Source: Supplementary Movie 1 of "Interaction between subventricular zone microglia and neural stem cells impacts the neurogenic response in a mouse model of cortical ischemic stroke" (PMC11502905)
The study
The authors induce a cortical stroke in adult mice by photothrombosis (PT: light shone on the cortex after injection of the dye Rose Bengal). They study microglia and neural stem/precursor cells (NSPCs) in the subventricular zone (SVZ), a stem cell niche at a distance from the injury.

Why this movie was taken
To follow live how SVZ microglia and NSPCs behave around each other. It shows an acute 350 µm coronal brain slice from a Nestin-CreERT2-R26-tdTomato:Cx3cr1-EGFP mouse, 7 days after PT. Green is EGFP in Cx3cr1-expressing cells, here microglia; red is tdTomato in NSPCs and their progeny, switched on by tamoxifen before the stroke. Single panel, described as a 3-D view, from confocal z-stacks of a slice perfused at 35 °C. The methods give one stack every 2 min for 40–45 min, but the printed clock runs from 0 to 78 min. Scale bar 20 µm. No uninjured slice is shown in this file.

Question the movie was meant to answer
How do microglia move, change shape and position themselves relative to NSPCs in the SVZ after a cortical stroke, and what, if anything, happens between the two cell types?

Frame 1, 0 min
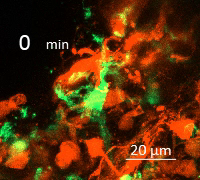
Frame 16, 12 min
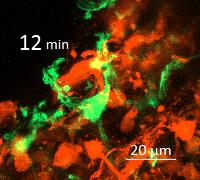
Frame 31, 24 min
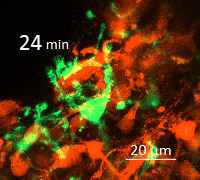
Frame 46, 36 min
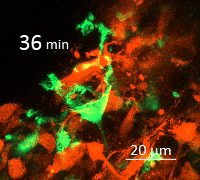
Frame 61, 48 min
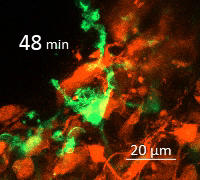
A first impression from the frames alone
A compact double-signal ball leaves an NSPC-lineage cell tip and appears nearer the microglial soma 2 min later, then disappears. The notes do not mention this event. At 22 min a ball about 3 µm wide, with both EGFP and tdTomato signal, sits at the tip of a spindle-shaped tdTomato-positive cell. At 24 min a similar, mainly EGFP ball lies roughly 5 µm closer to the anchored microglia's soma, and by 26 min it is gone. If it is one object, its direction and speed would suit a small bite of NSPC carried inward on a process too thin to resolve (trogocytosis), which would be the best uptake candidate in the movie. Alternatives are a bulbous microglial tip that touched and withdrew empty, two unrelated process tips crossing the volume, or a shed vesicle. Only two time points show it, so identity is uncertain.

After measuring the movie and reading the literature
Microglial blob briefly visits a stem-lineage cell
In one brain slice taken a week after a stroke, a 3-micrometre green blob of immune-cell signal appears over the tip of a red stem-lineage cell, a similar one lies 5 micrometres away two minutes later with no detectable red cargo, and then it is gone; a passing cell process is the simplest reading, but which cell owned it could not be tested.

The bite reading needs three tests that the file cannot give: depth, enclosure, and which cell owned the ball. What follows is one event at two time points in one slice.

Both pictures are real and distinct. At 22 min a sharp green ball, 3.0 um wide, overlies the tip of a spindle-shaped red cell. At 24 min a similar ball, 3.4 um wide, lies 5.0 um away, and the distance to the anchored microglia's soma has fallen from 10.5 to 5.4 um. Neither is there at 20 or 26 min. The first reader's places and times are right.

The red signal is mixed evidence. At 22 min it is higher than simulated green overlay predicts and higher than in all 11 ball-free images between 12 and 34 min. That counts against a plain touch. But 6 of 61 other green blobs over similar red show as large an excess, so it does not identify cargo. At 24 min there is no detectable red: 114 against 111-159 in neighbouring images, where simulated cargo of 150 would read 138-167. A ring at 6 min shows that a red core can be seen. Dim cargo stays possible. The red cell shows no step loss, only a slow decline that continues afterwards.

The owner is unknown. No stalk joins the ball to the soma. A faint strand leads past both positions toward a dim green cell on the right that the first reader did not mention. Few compact blobs anywhere join a larger green body (3 of 16 at low threshold), so a free fragment is not excluded. Nor is coincidence: shuffling blob times makes the two successive in 8% of trials.

I favour, at about 60%, one process tip that passed over or touched the red cell and withdrew. The nearest paper I opened films CX3CR1-GFP microglia in slices after nerve injury sending brief cups to a labelled cell and retracting them; slicing itself also alters microglia. Known microglial trogocytosis involves bites under about 1 um.

The source paper reports whole-cell engulfment and event counts. Supplementary Fig 5b shows another field; Figs 1-3 show no slice imaging. This ball is not described.

Seen: two transient green balls, the second without detectable red. Untested: identity as one object, contact, uptake, mechanism. It is at most one possible SVZ example of a familiar behaviour, and I score it low.

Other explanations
(1) Two unrelated tips crossing the volume, about 17%. For: two points only; time-shuffling puts them in succession in 8% of trials. Against: similar size and brightness, 5 um apart.
(2) Free EGFP+ fragment or shed vesicle, about 14%. For: no resolved stalk, as for 13 of 16 blobs at low threshold. Against: nothing shows detachment; gone by 26 min.
(3) Trogocytosis with tdTomato carried inward, about 7%. For: direction toward a soma; red excess at 22 min above simulation and above 11 of 11 nearby images; small decline in body red. Against: 6 of 61 other blobs show as much excess; no red at 24 min where cargo of 150 or more would mostly show; no step loss; documented bites are under 1 um. Dim cargo untested.
(4) Video artefact, about 2%. Against: distinct images, no drift, sharp balls. The yellow tint alone may be overlay or compression.

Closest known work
Nearest: PMC7250868 (opened), two-photon of CX3CR1-GFP microglia in slices after axotomy: processes extend to a labelled neuron, form brief cups and retract; 15 cups per cell per 30 min when activated. Same: reporter, slice, distant injury, brief visits. Differs: spinal motoneurons, process attachment resolved. Left as new: at most one unproven SVZ example over an NSPC-lineage cell.
PMC5964317 (opened): presynaptic trogocytosis with cargo inside microglia; bites under about 1 um.
PMC7963485 (opened): axon trogocytosis in live Xenopus.
PMC4330885 (opened): fixed postnatal SVZ, microglia contact radial glia and take up tracer; partial phagocytosis only suggested.
PMC3558702 (opened): review; branches engulf, cups carried to the soma.
PMC11208608 (opened): slicing and focal ATP alter microglia and drive process motility.
PMC10929239 (opened): nothing relevant in the passages found.

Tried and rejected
Repeats and drift as causes: rejected. Compression or overlay as the sole cause of the 22 min red excess: simulation falls short, though 6 of 61 real blobs match it. My earlier statement that the tip's own variation explains the excess: narrowed, since it holds across the whole film (2 of 39) but not nearby (0 of 11). Stalk to soma: none. Owner by thresholding: inconclusive. Time shuffle: 8%, not decisive.

